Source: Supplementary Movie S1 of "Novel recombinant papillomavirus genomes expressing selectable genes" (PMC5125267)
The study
The authors replace part of the late region of the human papillomavirus HPV18 genome with marker genes (drug resistance, GFP), put these genomes into primary human foreskin keratinocytes, and test their use for studying the early viral life cycle.

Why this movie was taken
To follow transfected cells live under drug selection. Keratinocytes were transfected with HPV18-GFP::SH, which carries GFP fused to a Zeocin-resistance gene, and plated on irradiated J2-3T3 mouse fibroblast feeders, which do not carry the construct. Green is GFP fluorescence from the fusion protein; no other channel is shown. Single panel from an Incucyte incubator microscope, field 5.55 x 4.72 mm, scale bar 1.10 mm. Cells were under Zeocin selection during imaging. The printed clock runs from day 0, 0:00 to day 15, 20:00 in 62 frames (about 6 h apart on average); whether its zero is the moment of transfection is not stated.

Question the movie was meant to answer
What happens over time to the number, position and arrangement of GFP-expressing cells under Zeocin selection?

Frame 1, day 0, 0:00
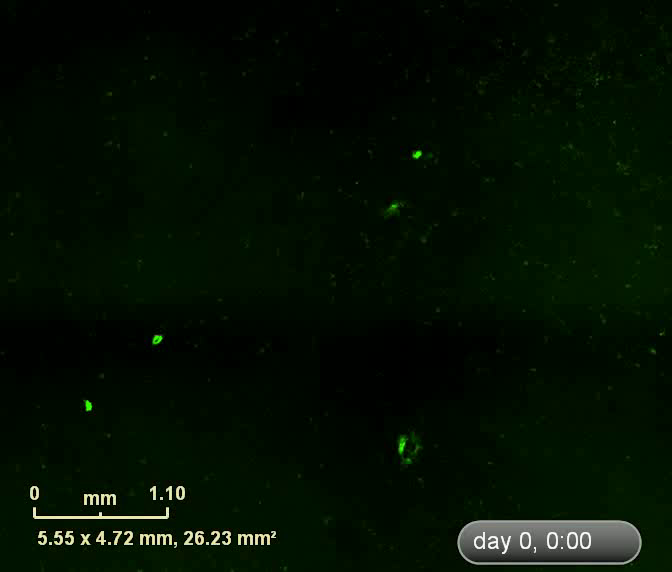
Primary human keratinocytes carrying a recombinant HPV18 genome are being selected here on a layer of mouse fibroblasts, which irradiation has stopped from dividing but which still supply attachment and growth support. In HPV18, the early proteins E1 and E2 replicate the viral DNA as an episome, while E6 and E7 weaken p53 and Rb control and keep the host cell cycling. This construct keeps those early genes but replaces part of the late region with GFP fused to a Zeocin-resistance protein. Zeocin breaks DNA; resistance proteins of this type bind the drug and block it, so a glowing cell should also be a protected one. The experiment asks whether such cells persist and divide into colonies as unprotected cells die.

At the start, expressing cells are rare: about five separate bright sources lie scattered across 26 mm². Three are compact, roughly 60–80 µm, consistent with one or a few cells. One is dimmer and diffuse. The largest, about 0.2 mm across, is an uneven ring around a dark centre, probably several cells already grouped together. The faint specks elsewhere are probably autofluorescent cells or debris. GFP alone cannot yet distinguish stable genome maintenance from transient expression.

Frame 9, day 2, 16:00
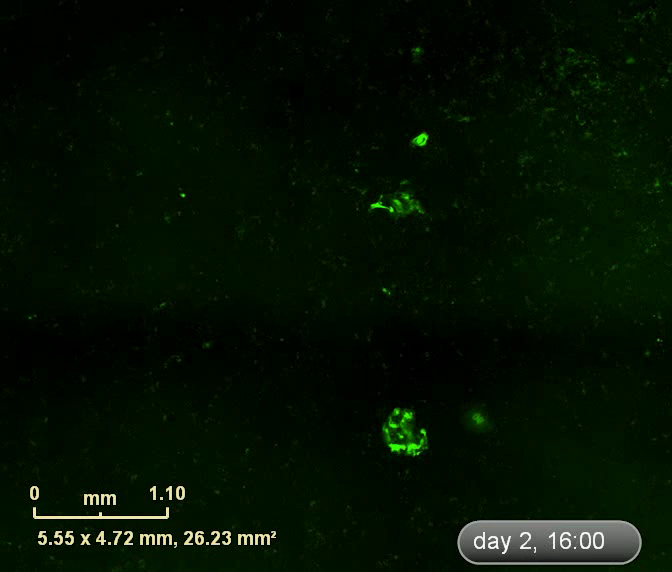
Under Zeocin, the expressing founders diverge: two grow as groups while two others are lost. The uneven ring fills in and widens steadily, from about 0.2 to nearly 0.4 mm. The dim, diffuse source resolves into separate cells by day 1, then becomes an irregular patch of about 0.4 mm with a bright projection at its edge. Division probably drives this, supported by E6/E7, but cell spreading and rising GFP could also enlarge the glowing area.

The two bright, compact sources away from these groups fail separately. One is reduced to a speck within 8 h. The other contracts and then collapses to a speck between day 1, 8:00 and 16:00, which suggests death or detachment. Whether Zeocin killed them cannot be told without unselected cells. Strong early GFP therefore did not guarantee survival, perhaps because those cells were already stressed or differentiating. The third compact source persists but barely expands.

GFP varies within each colony, possibly with viral genome copy number or differentiation. A hazy source beside the lower colony, seen from day 1, 16:00, may be a new expresser or an out-of-focus cell.

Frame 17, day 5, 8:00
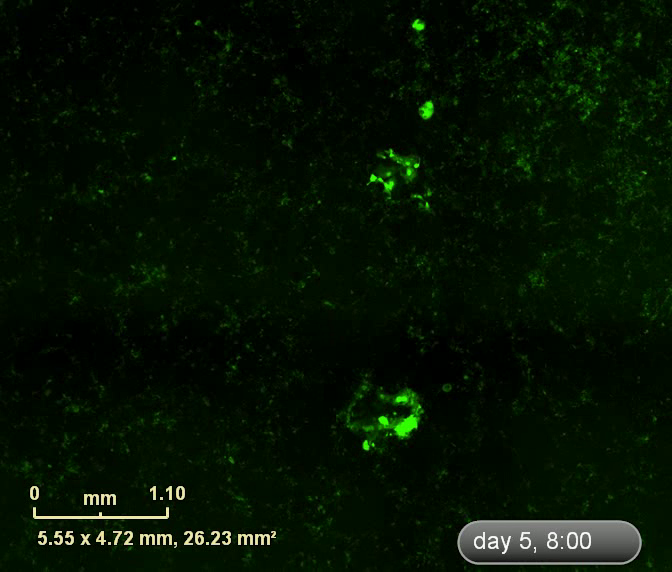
The lower colony keeps expanding, but its GFP becomes less uniform. It rearranges into a dense group of bright clumps by day 3, 16:00, then a dim fringe spreads along one side, widening it to about 0.7 mm by day 5, 8:00. Division with outward migration probably explains this. Much of its interior then darkens, while brightness concentrates in a patch and rounded clumps. The dark area may reflect lost cells or reduced expression; the bright clumps could be piled-up, differentiating or stressed cells.

The upper colony breaks into separate bright cells around a dim centre, so reshaping or partial loss fits better than steady growth. The compact source above it enlarges only slightly. Beyond that, a faint source brightens into a compact spot of about 0.1 mm, showing delayed expression or expansion.

The hazy source vanishes by day 3, 16:00, leaving only a faint ring nearby, which argues against a new colony. Dim specks become four to six times more widespread after day 4, 0:00, mostly within 8 h. They are probably autofluorescent dying cells or debris, perhaps including the feeders, which carry no resistance gene; a rise that abrupt could also be partly focus.

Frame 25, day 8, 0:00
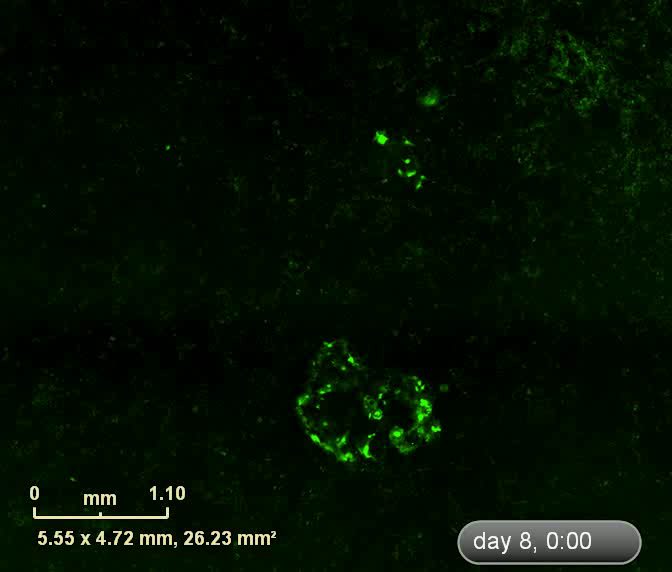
One colony is now pulling ahead while its neighbours fail. The lower colony grows from about 0.7 to 1.2 mm across, its edge moving outward on most sides at roughly 4 µm/h, fastest on the side away from its bright patch. Division probably drives this, with rim cells migrating over the feeders.

That bright patch resolves into rounded clumps by day 6, 16:00, then thins as bright cells become distributed around the rim, so part of it was probably crowded cells that later spread, although loss or dimming could contribute. The interior stays mostly dark. Differentiated or low-expressing cells could occupy it, or cells could be missing; GFP alone cannot tell.

The upper colony tightens into a ring, then falls to a few scattered bright cells by day 7, 16:00. The compact source beside it elongates, then fades to a haze, and the late-brightening spot disappears by day 6, 16:00, so neither founded a lasting colony. Background specks roughly halve in two sudden steps, at day 6, 0:00 and day 8, 0:00, and hold level between them. The whole field dims and shifts slightly at the same moments, so medium changes probably wash debris away; gradual clearance by cells fits less well.

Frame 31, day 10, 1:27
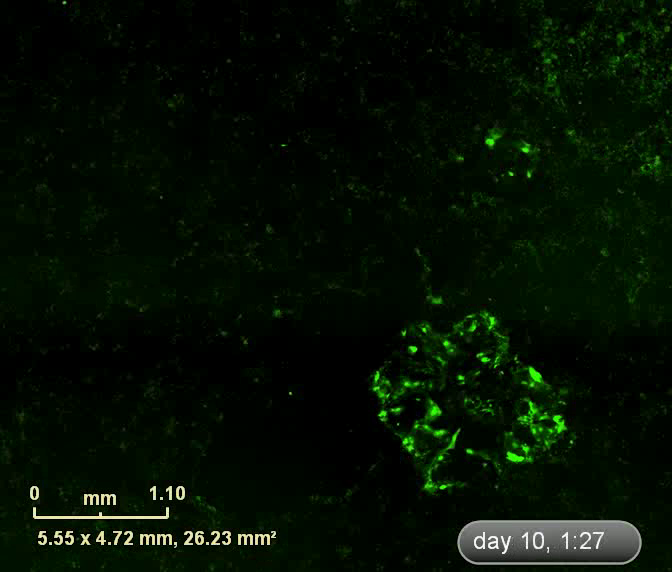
The surviving colony keeps expanding, and its centre is now repopulated with visible expressers. It widens from about 1.2 to 1.5 mm by day 8, 16:00, each edge advancing near 8 µm/h, then slows to about 3 µm/h and reaches nearly 1.7 mm. Division and rim migration probably drive this, with growth partly filling the notch between the two lobes; the slowdown may reflect crowding.

From day 9, 0:00, GFP-positive cells appear across much of the formerly dark interior, breaking the ring into a patchy network. Inward movement, renewed division or rising expression in dim resident cells could each explain this. It weakens the idea of a permanently empty or fully differentiated centre, although dark gaps remain.

The upper group dims to a few separate bright cells without expanding, and its hazy neighbour fades away. At day 10, 1:27 both groups are displaced together, a field shift, not migration. In the same step, a strip along one side of the colony loses about six-sevenths of its dim specks, while the background above the colony keeps them. Feeder or dead-cell material probably detached there during handling, baring the ground ahead of that edge. No new colony is evident.

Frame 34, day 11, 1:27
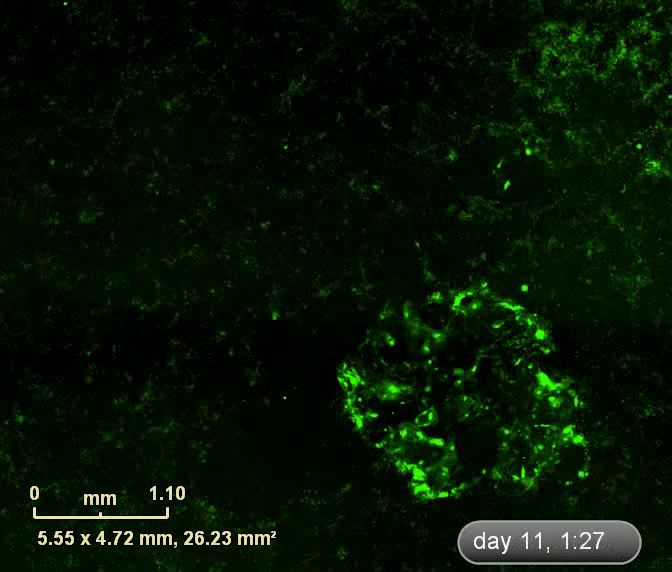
The surviving colony speeds up again, widening from about 1.7 to 2.1 mm in one day, so the earlier slowdown was temporary and does not support lasting crowding. Its free edges advance unevenly: roughly 11 µm/h on the side facing the newly cleared strip, about 6 µm/h opposite, and only about 3 µm/h at the lower tip. The indentation between its upper and side lobes fills faster still, rounding the outline. Continued division plus rim migration probably explains this. Bared ground may favour the fastest edge, but the opposite edge also sped up, so clearing cannot be the whole cause.

GFP-positive cells thicken the lower lobe into a network, yet a sharp dark gap of 0.3–0.4 mm persists beside it. Because glowing cells surround it, missing or GFP-low cells remain possible.

The upper group dwindles from about five bright cells to two or three, suggesting continuing loss or silencing. Beyond it, a faint mesh brightens, perhaps weak expressers or autofluorescent dying cells. A bright round body appears there at day 10, 16:00 and is gone by day 11, 1:27, fitting floating debris better than a founder.

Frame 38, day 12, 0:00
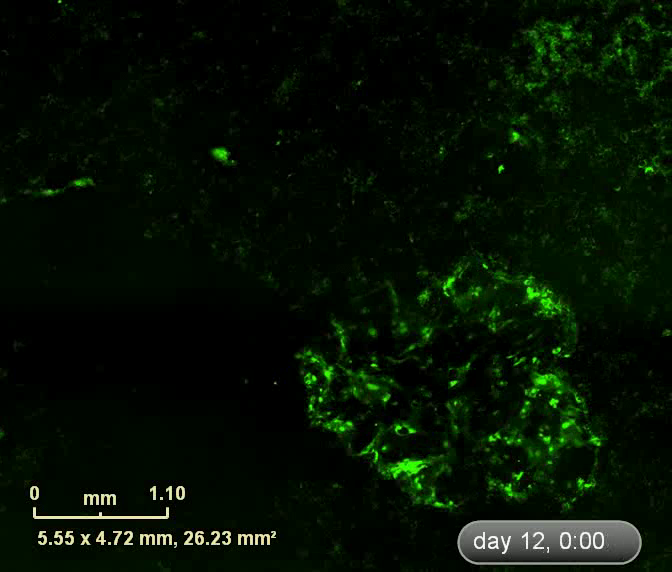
The surviving colony keeps spreading, widening from about 2.1 to 2.5 mm, so its cells still grow under Zeocin, probably through continued division plus rim migration. After allowing for a field shift near day 11, 20:00, the edge away from the failing upper group advances at about 12 µm/h. The lower tip still lags, at about 4 µm/h, so growth stays strongly one-sided.

Expressers remain patchy and several interior cells look stretched into thin strands. By day 12, 0:00 faint strands enter the sharp dark gap, favouring infilling or rising expression there.

Between day 11, 16:00 and 20:00, a broad area of dim background beside the colony disappears, extending the strip bared at day 10, while a bright streak and a clump appear along its border. Feeder or dead-cell layers probably peeled off and folded, perhaps during plate handling; feeders that carry no resistance gene may have been weakened by Zeocin. Such sudden sources are unlikely to be new colonies. The upper group persists as two bright remnants without expanding.

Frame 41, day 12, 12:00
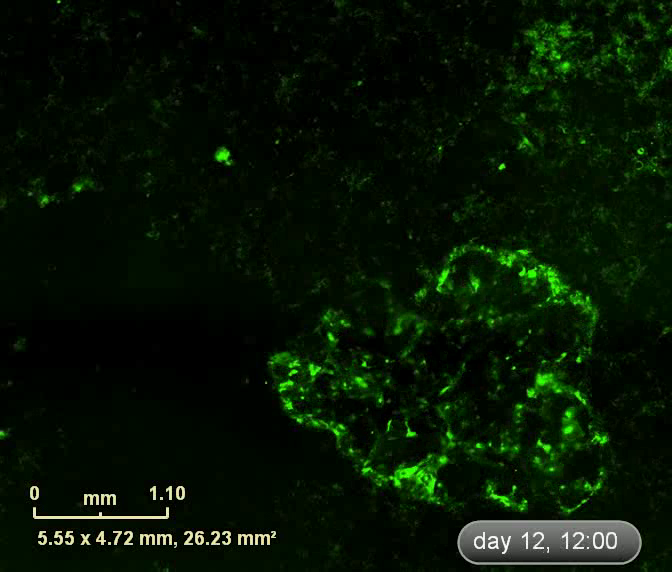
The surviving colony spreads faster, widening from about 2.5 to 2.8 mm in 12 h. Its edge facing the recently cleared area advances about 0.25 mm, near 20 µm/h, nearly double the earlier rate, with some easing in the last 4 h. The upper lobe also moves outward on its far side (about 15 µm/h), while the lower tip barely moves. Loss of the overlying or feeder layer may have removed an obstacle, but release of tension in the sheet could also contribute. Such speed over hours points more to migration and spreading than to division alone.

Expressers now form more continuous bands along the upper and cleared-side edges, while the middle stays sparse. The bright lower clump fans into strands, then draws together, so these cells are probably being stretched and rearranged. Expressers bridge the middle of the sharp dark gap, covering about 40% of its former centre by day 12, 12:00. This supports infilling or rising expression there; the open part now lies nearer the lower margin.

The bright streak along the cleared border retracts into two clumps, as folded, detached material would. One upper-group remnant dims, leaving a single bright one.

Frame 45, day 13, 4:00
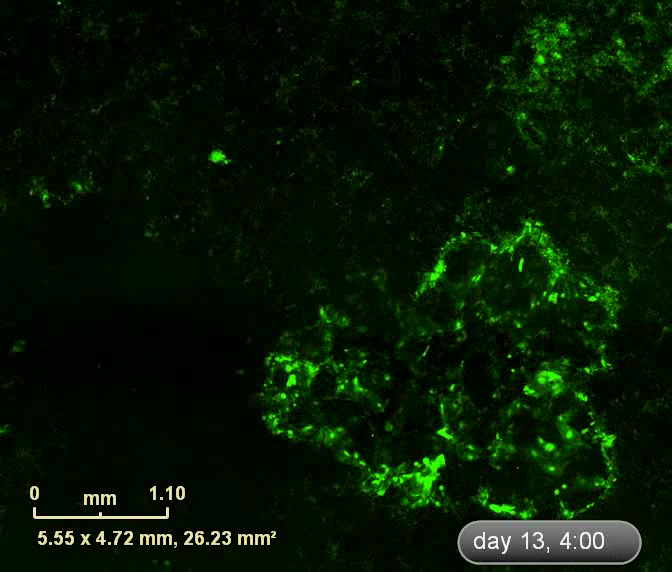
The surviving colony now advances mainly where its upper lobe meets intact surroundings, while its front on the cleared side nearly stalls. The upper rim moves steadily outward by up to 0.27 mm (about 17 µm/h) and buckles into two arcs with a notch between them, so some groups of rim cells probably migrate faster than their neighbours. The tip facing the cleared area gains only about 0.05 mm, although that lobe's lower flank fills out. Such a short burst fits transient tension release better than lasting removal of an obstacle, though poorer footing without feeders could also slow it.

Two bright, stretched cells in a dark pocket inside the cleared-side lobe disappear within 4 h, probably by detaching or dying. A strand of expressers separates this pocket from the dark space nearer the lower margin, which stays open. Between them, the stranded clump draws into dense, rounded bodies, suggesting retraction and piling up. Hazy, large expressers persist inside the opposite lobe, possibly stratifying above the basal layer. The last upper-group remnant survives without expanding.

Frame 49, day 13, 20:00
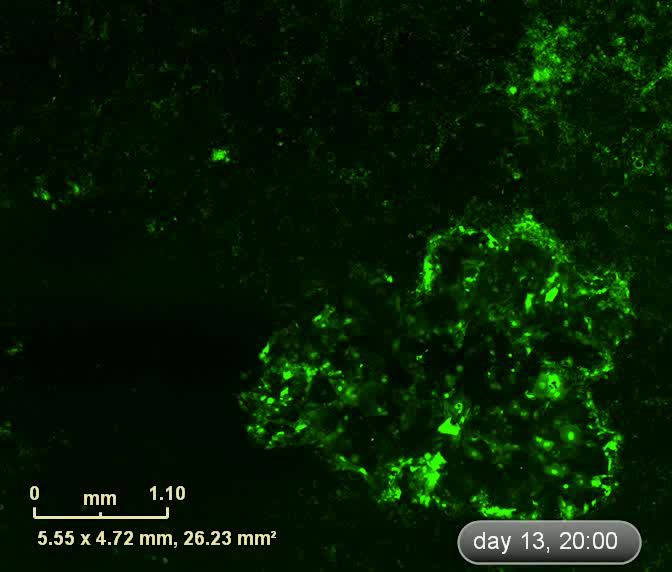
The colony's fastest growth moves back to the cleared side, and its width rises from about 2.9 to 3.2 mm. That tip advances about 0.18 mm over 16 h (near 11 µm/h), with cells spread in a looser network. The opposite upper flank gains roughly 0.1–0.2 mm, while the crests of the top rim slow to about 3–5 µm/h. The earlier stall on the cleared side was therefore temporary. Poor footing without feeders is a weaker explanation, and tension release alone cannot account for the renewed advance; division with intermittent migration fits better.

Inside, some expressers become larger and brighter: a wedge-shaped body above the lower dark space fills in to about 0.15 mm, and two elongated bodies intensify in the upper lobe. Cell-free background brightens too, so enlargement is firmer evidence than brightness. Differentiation could enlarge cells and, as known for HPV, amplify viral genomes, but clustering or piling up is also possible. Hazy expressers develop dark pits or round halos, perhaps reflecting vacuolation or raised cells blurred by focus.

The dark space near the lower margin stays open, and the isolated upper remnant survives without expanding.

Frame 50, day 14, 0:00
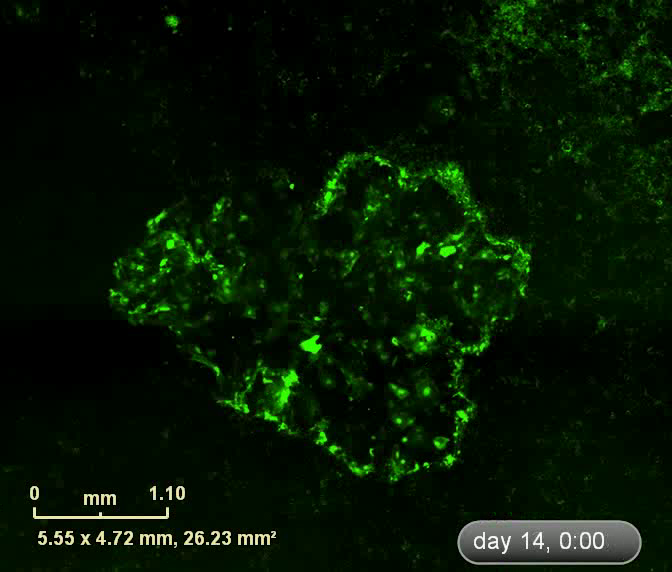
The surviving colony mostly holds its position over these 4 h. Its large displacement is the culture vessel being turned and shifted, not migration: the colony's interior and the distant dim mesh rotate together by about 16–17°. Measured against interior landmarks, the cleared-side tip gains about 0.05 mm and the shoulder between top rim and far flank up to 0.1 mm; most other edges move 0.04 mm or less. The rim stays intact through the handling, so these cells are probably well anchored to the dish or to each other. The isolated upper remnant does not follow exactly: it sits about 0.13 mm farther from the colony and looks hazier, so its cells were probably displaced or partly lost.

Interior expressers also change. The dense lower clump thins and the bright bar along the lower rim breaks into beads, while pits in the brightest hazy body fill in and its neighbour's halo fades. Partial loss of piled-up cells would explain the thinning, but the whole field dims at this step, and a new focal plane could explain the fading halos, which weakens vacuolation as their cause. The dark space stays open, bordered along the margin by a thin strand.

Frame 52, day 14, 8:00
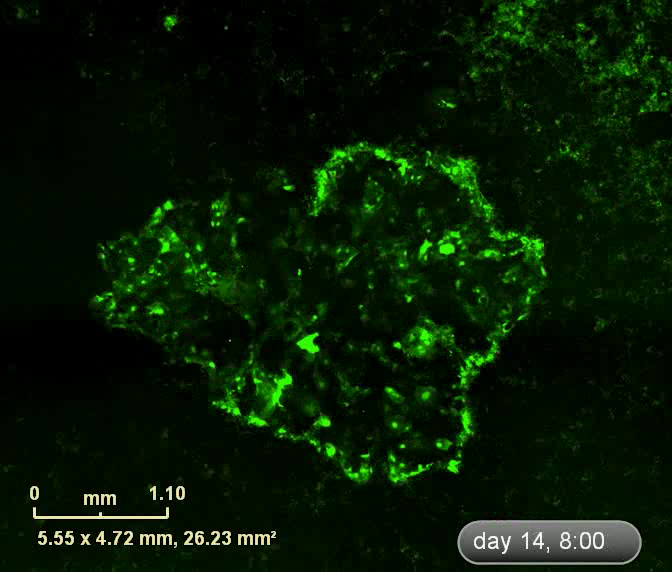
The surviving colony resumes spreading on several fronts, widening from about 3.5 to nearly 3.8 mm in 8 h, measured along its new orientation. Its cleared-side tip gains about 0.06–0.07 mm in each 4 h, near 15 µm/h, and the opposite flank advances at a similar rate. The top rim moves more slowly, and the lower tip is almost static. The wedge-shaped body and the bright bodies in the upper lobe barely move, so the outward motion is concentrated near the margin. Migration and flattening of rim cells probably lead it, with division supplying cells; the interval is too short for division alone.

The concave notch on the far flank becomes shallower as expressers form a thicker, more continuous band there. In other epithelia, cells pulling together along a concave edge can fill it this way. The thin marginal strand beside the dark space thickens into a beaded row of cells, probably by rearrangement or recruitment, yet the space stays dark. The isolated remnant still fails to expand.

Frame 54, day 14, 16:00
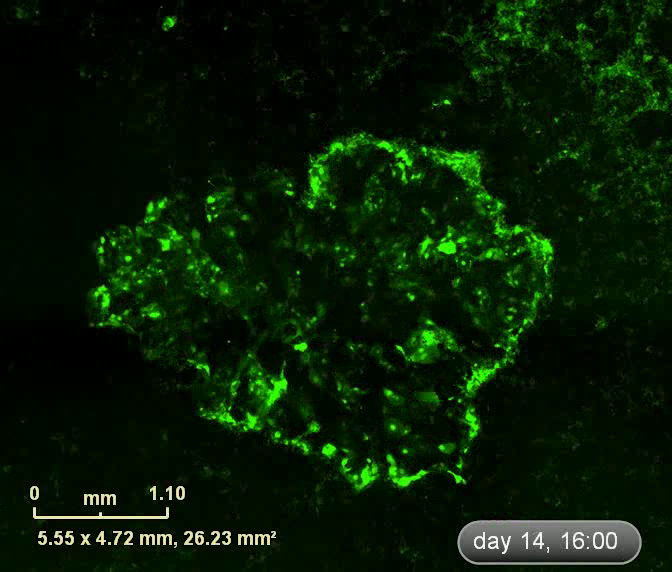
The surviving colony keeps spreading, but its advance shifts from the cleared-side tip to other margins. That tip nearly stalls, while the top rim and far flank each move outward about 0.07–0.08 mm (near 9 µm/h). The lower margin outside the dense clump gains about 0.12 mm. Interior landmarks barely move, so this again looks like rim cells taking turns to migrate, with division behind them.

Along the top rim, expressers close the break between the two arcs, leaving a short bright spur inside the new edge. Cells probably bridged the indentation by crawling or pulling together. The far-flank notch persists, although its band of cells thickens.

The wedge-shaped body collapses to roughly half its width within 4 h and does not recover. No comparable bright cells appear beside it, so shedding, contraction or death fits better than dispersal, and weakens the idea that it was a stable, genome-amplifying cell. The dark gap stays open, and the isolated remnant still does not expand.

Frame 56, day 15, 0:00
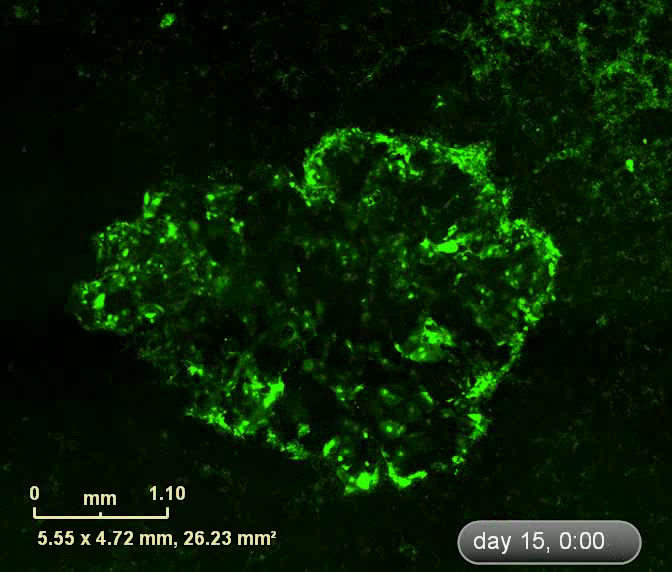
The surviving colony widens from about 3.8 to 4.0 mm as its cleared-side tip restarts, gaining about 0.07 mm in the first 4 h and 0.05 mm in the next. The far flank adds up to 0.08 mm and most of the top rim less, so rim cells again seem to take turns migrating, with division probably supplying them. The far-flank notch, which had persisted, nearly straightens as expressers advance along it, consistent with crawling or collective pulling. Just below, a bright spike at the lower corner disappears, so that edge loses or retracts cells.

Inside, the last bright part of the wedge-shaped body vanishes, strengthening the case for shedding or death. A bright cell in the upper lobe stretches into a spindle with a process, while some neighbours appear as rings with dark centres, possibly vacuolated or rounded cells.

The dark space beside the lower clump stays open and clears further, reaching about 0.36 mm across, and the isolated remnant does not expand. A bright speck appearing suddenly near the distant mesh is more likely debris than a founder.

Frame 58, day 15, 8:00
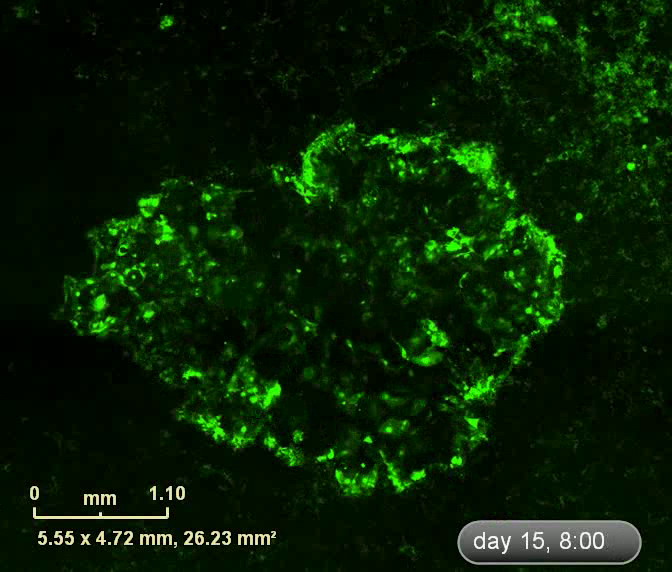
The surviving colony keeps expanding, its width growing from about 4.0 to nearly 4.2 mm, still unevenly along its rim. The cleared-side tip slows to about 0.03–0.04 mm in each 4 h (near 9 µm/h), while the lower part of the far flank bulges outward by 0.1 mm or slightly more. Thin, straight strands now edge the cleared-side lobe, probably stretched cells pulled taut as their neighbours advance.

Along the top rim, the recent bridge between the two arcs holds, but new breaks open on either side of it, first toward the cleared side and then beside the far corner. Neighbouring cells may have separated, dimmed or detached under tension, while expressers gather into a denser clump at that corner.

Interior expressers are less stable than the rim. The spindle in the upper lobe rounds up by 4:00, then shrinks, and the brightest hazy body loses its middle, leaving two pieces. Shedding or death of raised, perhaps differentiated, cells would fit both. A ring with a bright centre in the cleared-side lobe may be a vacuolated or rounded cell.

The dark space beside the lower clump widens from about 0.36 to 0.44 mm, so infilling is not under way there. No new colony appears.

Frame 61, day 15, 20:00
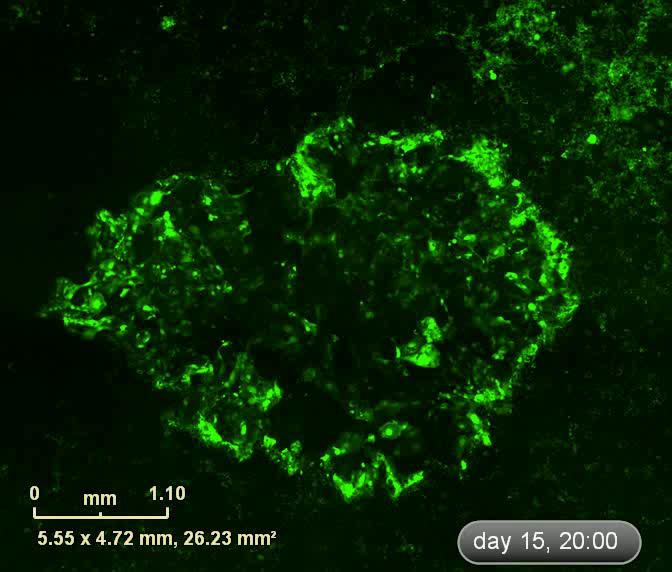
The surviving colony ends the movie still spreading, widening from nearly 4.2 to about 4.4 mm, with most of its advance completed by 16:00. Its cleared-side tip gains about 0.2 mm and extends thin processes, while the far flank gains about 0.1 mm, mainly before 16:00. The flank's remaining notch nearly straightens as the dense corner clump loosens along it, suggesting that rim cells redistribute as they migrate.

The interior thins: in the upper lobe a bright cluster breaks into faint outlines, and the ringed cell in the cleared-side lobe vanishes, probably by shedding, death or dimming. The hazy body's middle refills by 12:00 and its lower piece brightens, so its earlier split was not lasting loss. The dark space beside the lower clump grows to about 0.5 mm, and the breaks on both sides of the top-rim bridge widen, so expressers are withdrawing from these places as the margin advances.

Over the movie, about five starting sources yield one large colony and one non-expanding remnant. Zeocin-resistant expressers can therefore sustain growth for over two weeks, although GFP alone cannot show whether the viral genome remains episomal.

